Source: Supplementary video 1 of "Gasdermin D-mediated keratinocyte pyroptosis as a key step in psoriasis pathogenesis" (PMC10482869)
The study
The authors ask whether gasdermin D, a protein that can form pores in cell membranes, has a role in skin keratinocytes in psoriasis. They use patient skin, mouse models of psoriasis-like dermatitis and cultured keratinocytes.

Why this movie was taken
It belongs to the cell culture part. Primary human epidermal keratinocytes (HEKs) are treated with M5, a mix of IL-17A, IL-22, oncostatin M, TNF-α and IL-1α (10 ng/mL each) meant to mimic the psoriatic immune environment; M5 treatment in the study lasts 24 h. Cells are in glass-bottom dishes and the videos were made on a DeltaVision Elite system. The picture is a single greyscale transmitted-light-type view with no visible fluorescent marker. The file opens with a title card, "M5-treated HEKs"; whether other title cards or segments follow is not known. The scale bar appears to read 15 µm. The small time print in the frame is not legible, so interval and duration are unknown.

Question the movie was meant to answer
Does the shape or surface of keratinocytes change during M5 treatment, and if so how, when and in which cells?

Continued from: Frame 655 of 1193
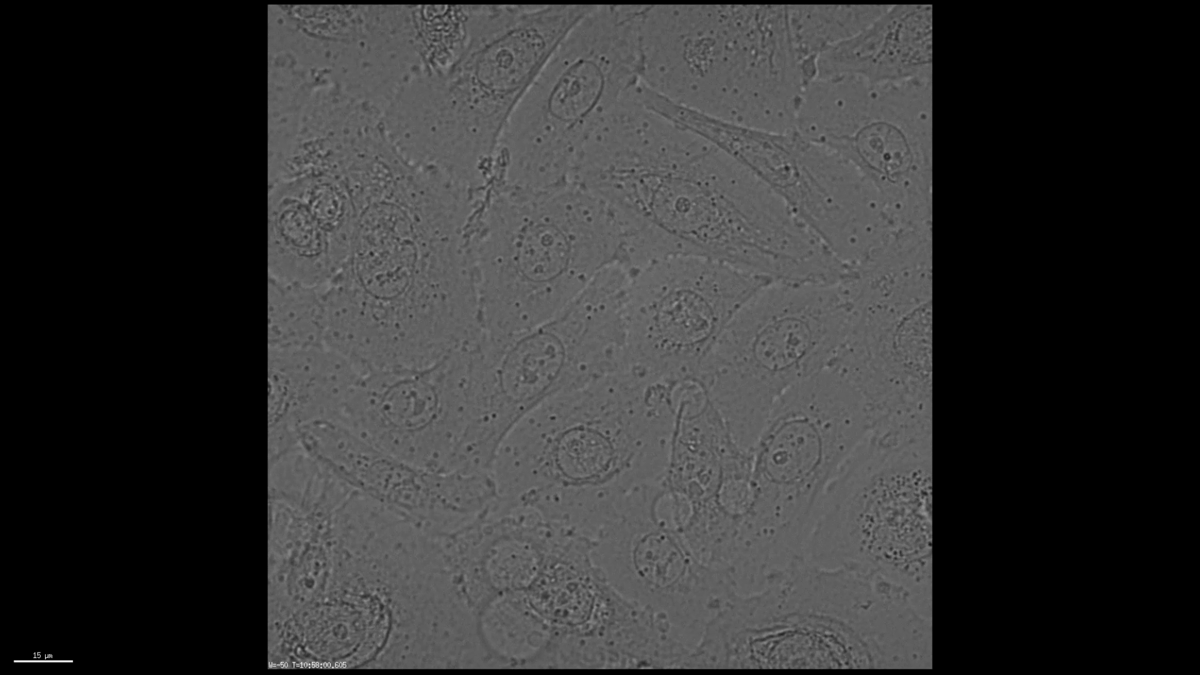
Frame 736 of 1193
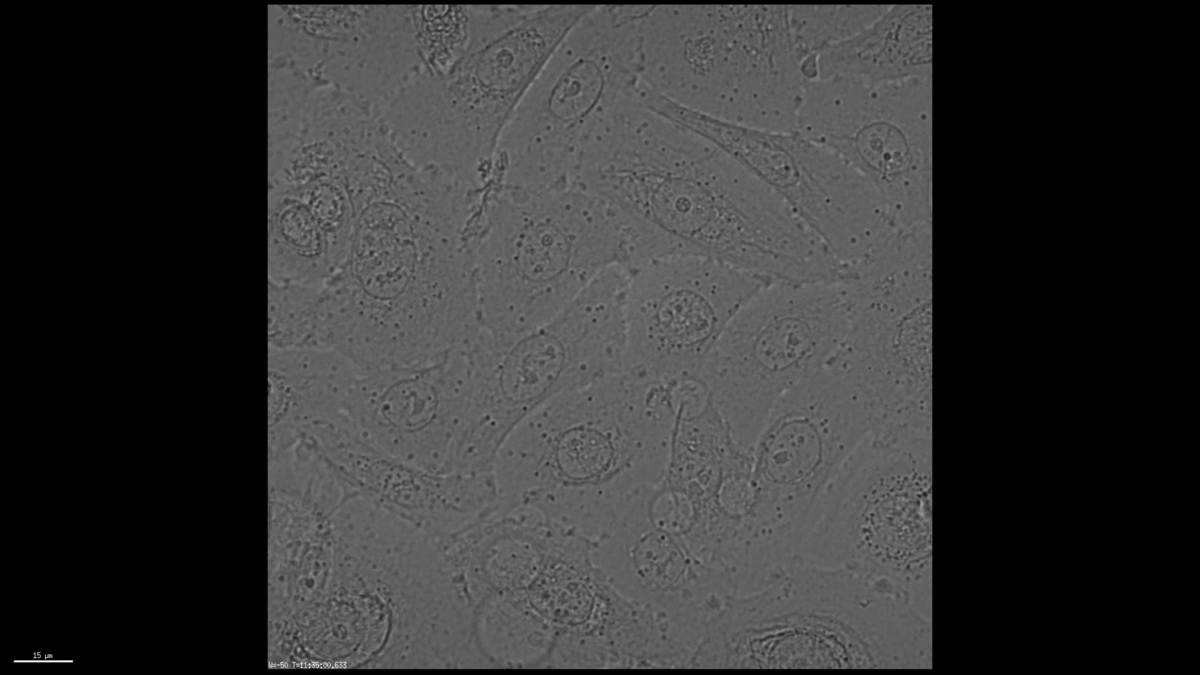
The third keratinocyte neither recovers nor balloons again. Over about 37 minutes by the clock, its former balloon remains at most a very faint dome among retraction fibres, its nucleus keeps dark clumps, and coarse granules stay in the body. A cell whose membrane no longer holds a gradient would stop swelling, so this is compatible with barrier loss; organelles can remain caught in the keratin network while soluble proteins escape. A dilute but intact balloon could look the same, and leakage is not measured.

The spindle-shaped cell lying against it begins an edge change of its own: its nearer tip is fold-like and dark, and late in the interval a small outline about 4 µm across lifts there. Its nucleus and body stay clear, so this is a local bleb or a retracting end, not general failure.

The lower granular cell's larger balloon widens to about 20 µm, somewhat faster than before, and the narrow cell's spheres gain at most about 1 µm.

Near the top right, a dark rounded body about 5 µm across persists at a cell junction. It may be a retracting protrusion or early edge injury, but is not a balloon. Most other nuclei and borders remain clear.

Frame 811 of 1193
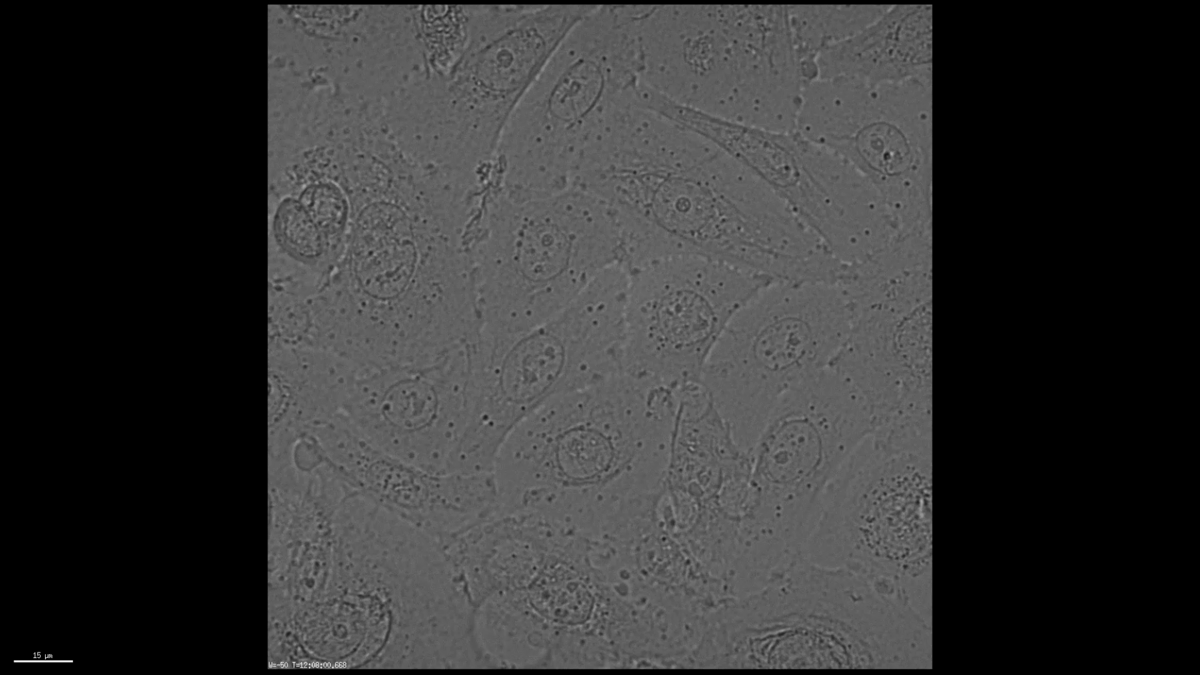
Three more sites now show membrane change, none of them in the third keratinocyte, which stays collapsed-looking with a clumped nucleus. Over about 33 minutes by the clock, the tip of its spindle-shaped neighbour lifts into a smooth bulge that widens to about 6-7 µm while that cell's nucleus and body stay clear, so the membrane can fail locally before the whole cell is affected.

The two compact bodies at the left join the response. From about a third of the way through they swell by roughly 2 µm and gain smooth, dark rims that stand off from their granular contents, as if a bounding membrane is lifting, and the border around them draws in. This favours a dying or engulfed cell over simple paired nuclei, without naming the pathway.

Late on, the keratinocyte lying between the narrow cell and the lower granular cell begins to fail: its nucleus blurs among bright granules, and dark bodies 2-3 µm across appear where it meets the lower granular cell. Both of those neighbours are already ballooned. The lower cell's large balloon widens again, to about 22 µm, and holds. Most other nuclei stay clear.

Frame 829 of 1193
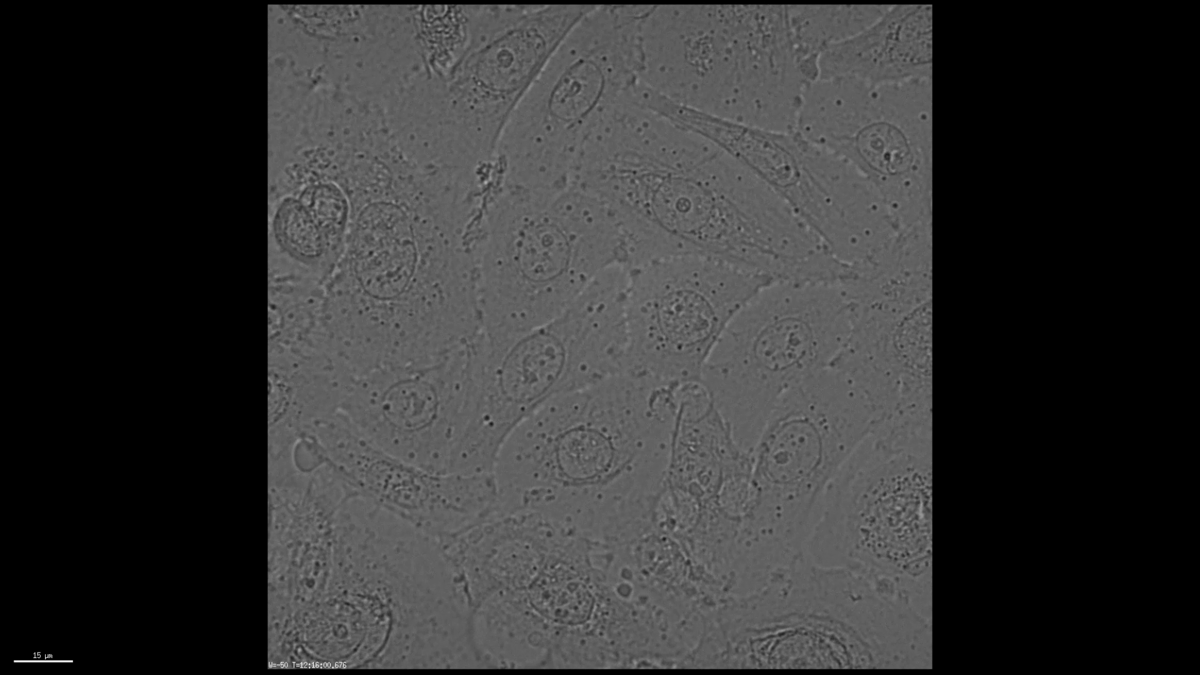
The injured keratinocytes hold their swollen state, while two recent sites advance. Over about 8 minutes by the clock, the spindle cell's tip bulge stays near 6-7 µm, the narrow cell's spheres barely change, and the lower granular cell keeps its large, faint balloon and granular centre.

In the keratinocyte between those two cells, one of the dark bodies along its border rounds up to about 3.5 µm and its nucleus stays hidden among coarse granules. The narrow cell showed dark blebs of this kind before its pale spheres, so this cell is probably at the same early stage.

Beside the two compact bodies, which stop enlarging, the curved boundary within the upper one sharpens and dark streaks become clearer in the thin cytoplasm just below. Below the streaks, in a cell cut off by the edge of the view, the granular nucleus loses its outline and a pale, dark-rimmed bulge just enters the view, about 3 µm of it showing. The streaks are probably membrane folds or a retracting margin. Most other nuclei and borders remain clear.

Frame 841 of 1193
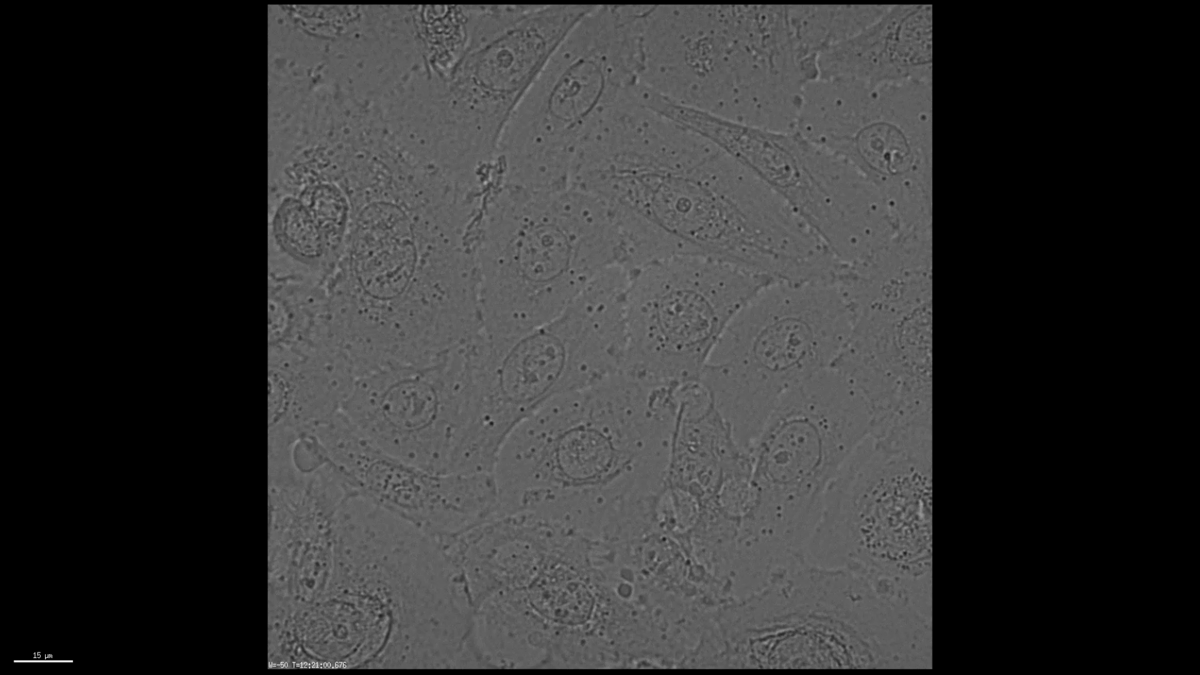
A keratinocyte at the edge of the view is now ballooning. Just below the streaked cytoplasm under the two compact bodies, its pale, dark-rimmed bulge advances in about 5 minutes from roughly 3 to 5 µm into the view and already spans about 14 µm along the edge. Granules and traces of the cell's nucleus lie beside or beneath it. Its speed and smooth rim point to fluid lifting the membrane rather than to a nucleus coming into focus, although part of the cell is out of sight.

The older cases stay swollen but nearly stable. The spindle cell's tip bulge and the narrow cell's spheres keep their size and smooth outlines, and the lower granular cell retains its faint large balloon and granular centre. The cell between those two still carries dark bodies along its border, without a pale balloon. Persistence without retraction suggests that actin is not pulling the membranes back; it cannot tell sealed pores from small open ones.

The two compact bodies also stop changing. Most other cells keep clear nuclei, nucleoli and borders.

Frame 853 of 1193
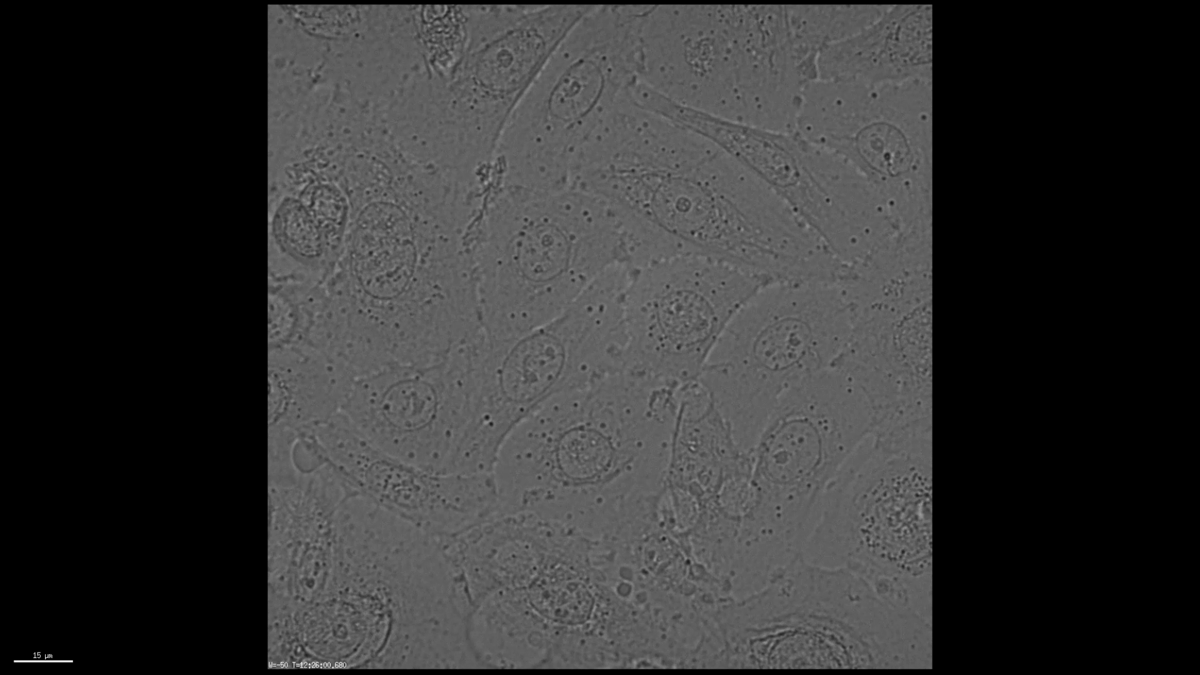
The edge keratinocyte keeps ballooning while the older cases show no clear change. Over about 5 minutes by the clock, its pale bulge below the two compact bodies advances from about 5 to 7 µm into the view, with a smooth dark rim. Water is therefore still entering this cell quickly, as in the third cell soon after onset; older balloons nearby creep much more slowly, so swelling probably decelerates as gradients run down or tension rises.

The spindle cell keeps its tip bulge, the lower granular cell keeps its faint large balloon and granular centre, and the narrow cell's spheres hold their size. The cell between the last two keeps its dark border bodies and shows no pale balloon. These membranes can still hold a bulge, although small pores could remain open.

The two compact bodies keep their dark rims and granular contents. The large nucleus beside them keeps its outline and internal texture, as do most other nuclei. Contact with a dying cell or debris has not visibly damaged this neighbour so far.

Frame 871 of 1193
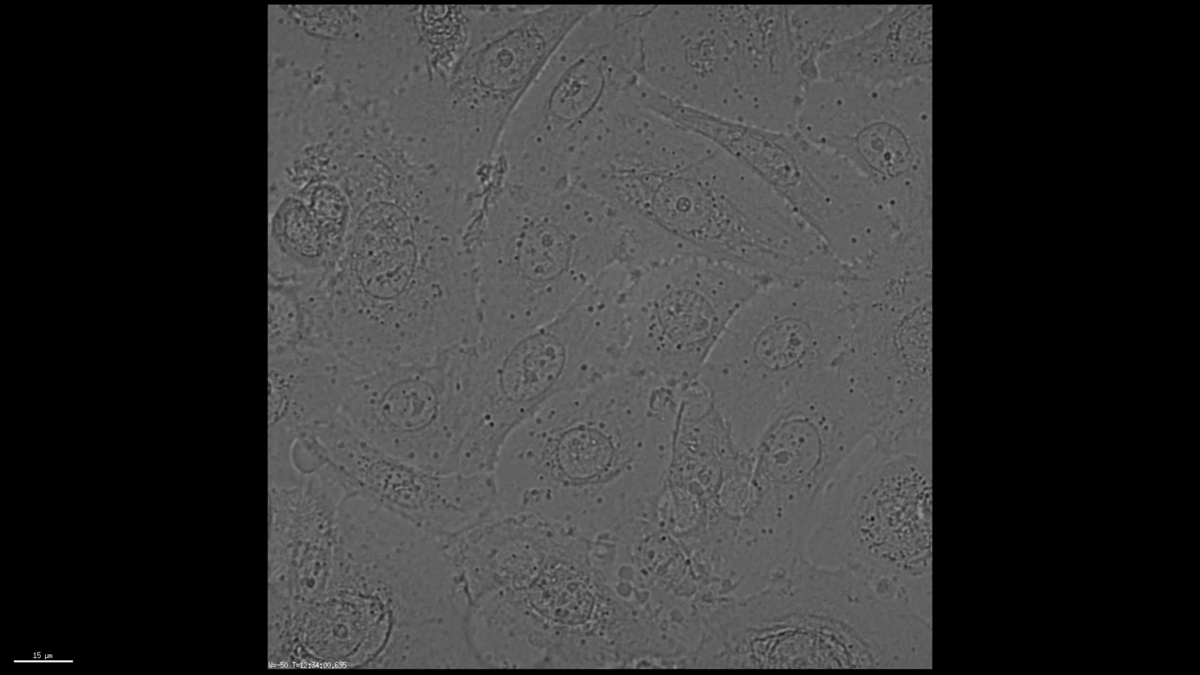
Injury advances in two keratinocytes while the older balloons hold. Over about 8 minutes by the clock, the edge cell's pale bulge widens a little further, to about 8 µm into the view, slower than just before. In the keratinocyte between the narrow and the lower granular cells, the dark border bodies become more numerous, three or four of them about 3-4 µm across, on both sides of a nucleus still crowded by granules. They probably mark cytoplasm pushed out where the cortex and junctions have let go; spaces opening between retracting cells could look similar.

The narrow cell's spheres and its interior do not visibly change, the lower granular cell keeps its faint large balloon, and the spindle cell keeps its tip bulge. Stable balloons mean that little net fluid is entering, not that the cells have recovered.

The two compact bodies do not progress, and the coarse granular cell at the right is unchanged, so its granularity alone does not signal imminent failure. Most other nuclei stay clear.

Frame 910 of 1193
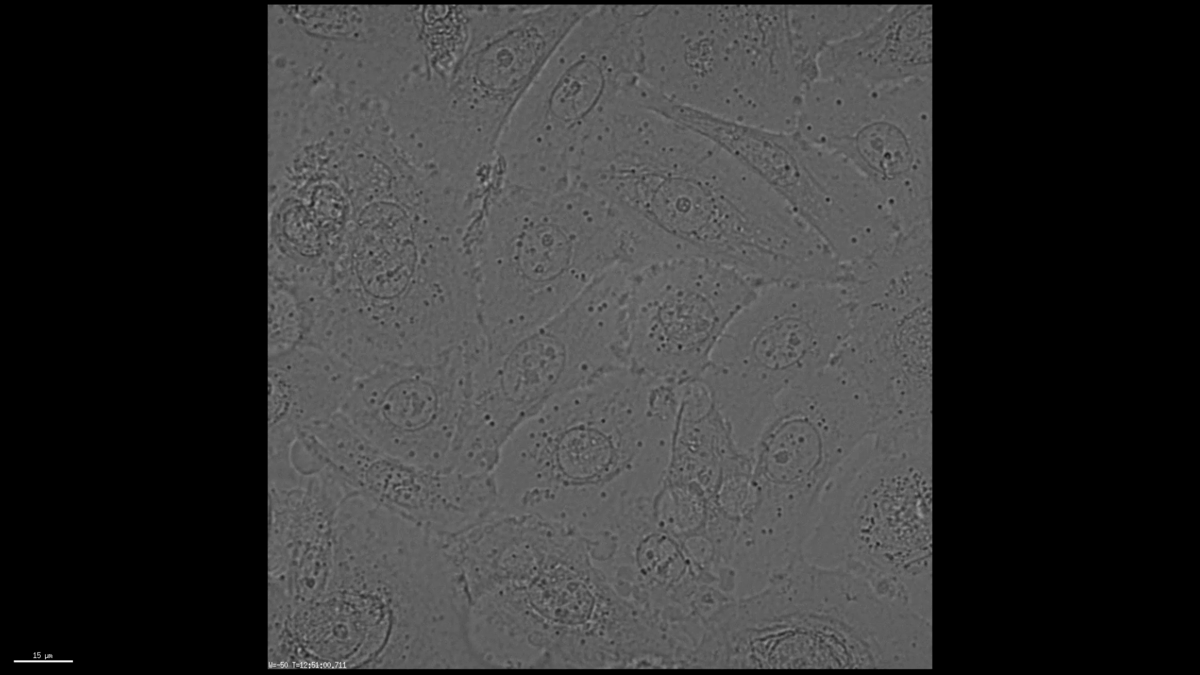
The keratinocyte between the narrow and lower granular cells crosses from dark blebs to a pale balloon. Over about 18 minutes by the clock, its dark border bodies flatten and fade, its nucleus emerges as a sharp, dark-rimmed oval about 12 µm across with dark clumps, and near the end a pale sphere appears beside the nucleus and reaches about 7 µm. Fading of the dark bodies just before a pale sphere appears fits cytoplasm taking on water or losing protein; the sharper nucleus may mean thinner cytoplasm above it or clumping chromatin.

The edge cell's bulge grows to about 11 µm into the view, and the lower granular cell's large balloon reaches about 23 µm as the smaller one beside it becomes indistinct. The narrow cell's spheres persist.

In the central cell just above, granules increasingly crowd the nucleus and the borders become beaded and scalloped. This resembles earlier cells before ballooning, but ordinary border remodelling remains possible. The two compact bodies show softer rims late, with a first small pale sphere beside them, and most other nuclei stay clear.

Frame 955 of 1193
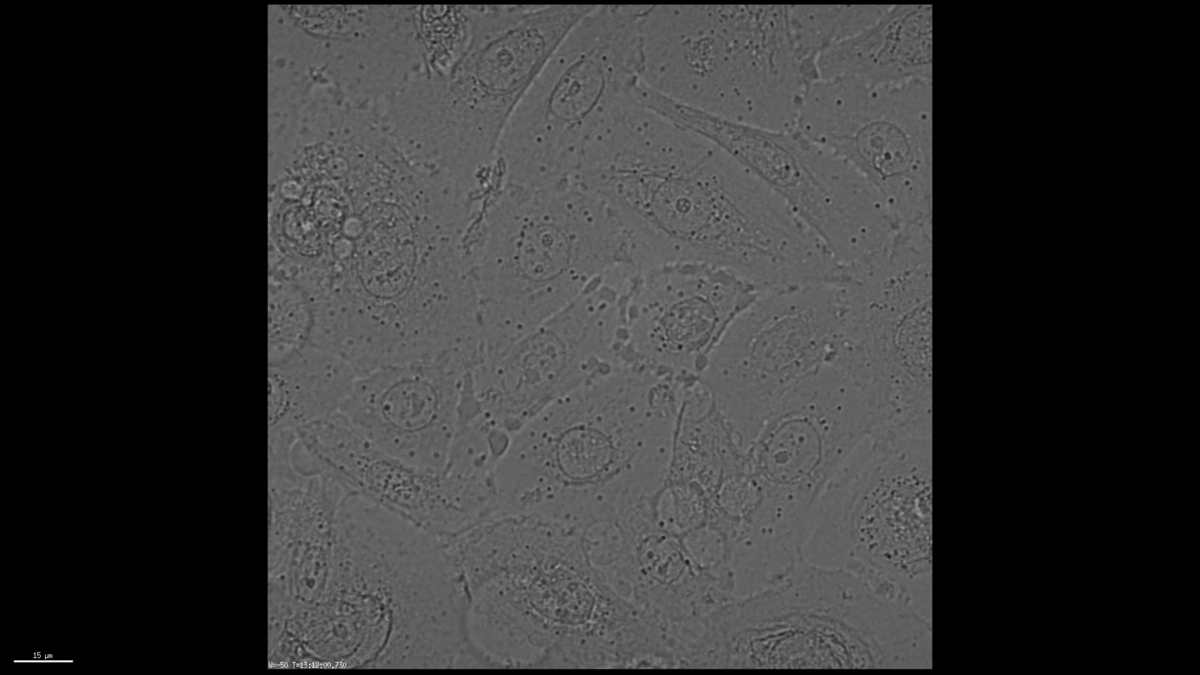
Edge injury now appears in a further group of keratinocytes. Over about 20 minutes by the clock, the beads around the central cell and along its left neighbour's borders merge or swell into smooth, dark bodies about 3-5 µm across, mostly from mid-interval on. Earlier cells passed through a similar dark-bead stage before ballooning, so ordinary border remodelling is now less likely. Their darkness suggests cytoplasm pushed out as cortex and junctions weaken, but spaces opening between retracting cells remain possible. The central nucleus grows coarser and more contrasted, while both the left and the right neighbour's nuclei become fainter.

The two compact bodies also resume activity: several pale spheres grow beside them to about 5 µm across and persist, as expected if membrane is lifting under fluid pressure.

The keratinocyte between the narrow and lower granular cells fills further: the sphere on one side of its nucleus widens from about 7 to 10 µm, and on the other side a dark patch pales and rounds into a second sphere of about 8-10 µm. The edge cell's bulge and the older balloons persist.

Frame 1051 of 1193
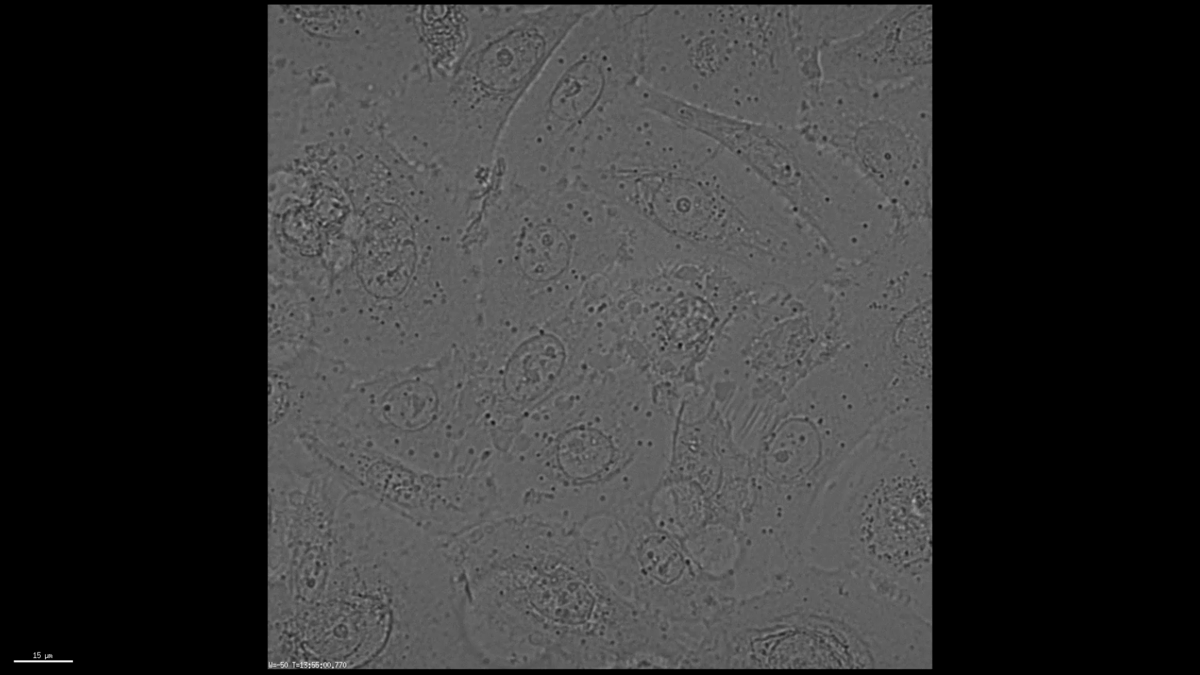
The keratinocyte cluster around the central cell is now losing its margins, without large pale balloons yet. Over about 43 minutes by the clock, its two neighbours change at much the same time: both nuclei regain contrast from about mid-interval, the left one with dark clumps as the smooth bodies along its borders fade, the right one amid a ragged margin with parallel streaks beside it, probably retraction fibres still attached to the glass. The central cell's margin goes last: its dark bodies flatten and its edge breaks up around a coarse, granular centre.

Loss of contrast in these bodies could mean dilution by water, escape of soluble protein or closing intercellular gaps; leakage is not measured. Failure of adjacent cells raises the possibility of spread, though shared susceptibility could explain it.

In the upper right, another cell's nucleus fades while its cytoplasm turns finely granular, without a balloon.

Balloons differ in durability. The in-between cell's two spheres reach about 12-13 µm and the compact bodies' right-hand one about 6 µm while paling, whereas the narrow cell's right sphere shrinks from about 10 to 7.5 µm late on as its left one widens to about 13.5 µm. The spindle cell's bulge turns faint.

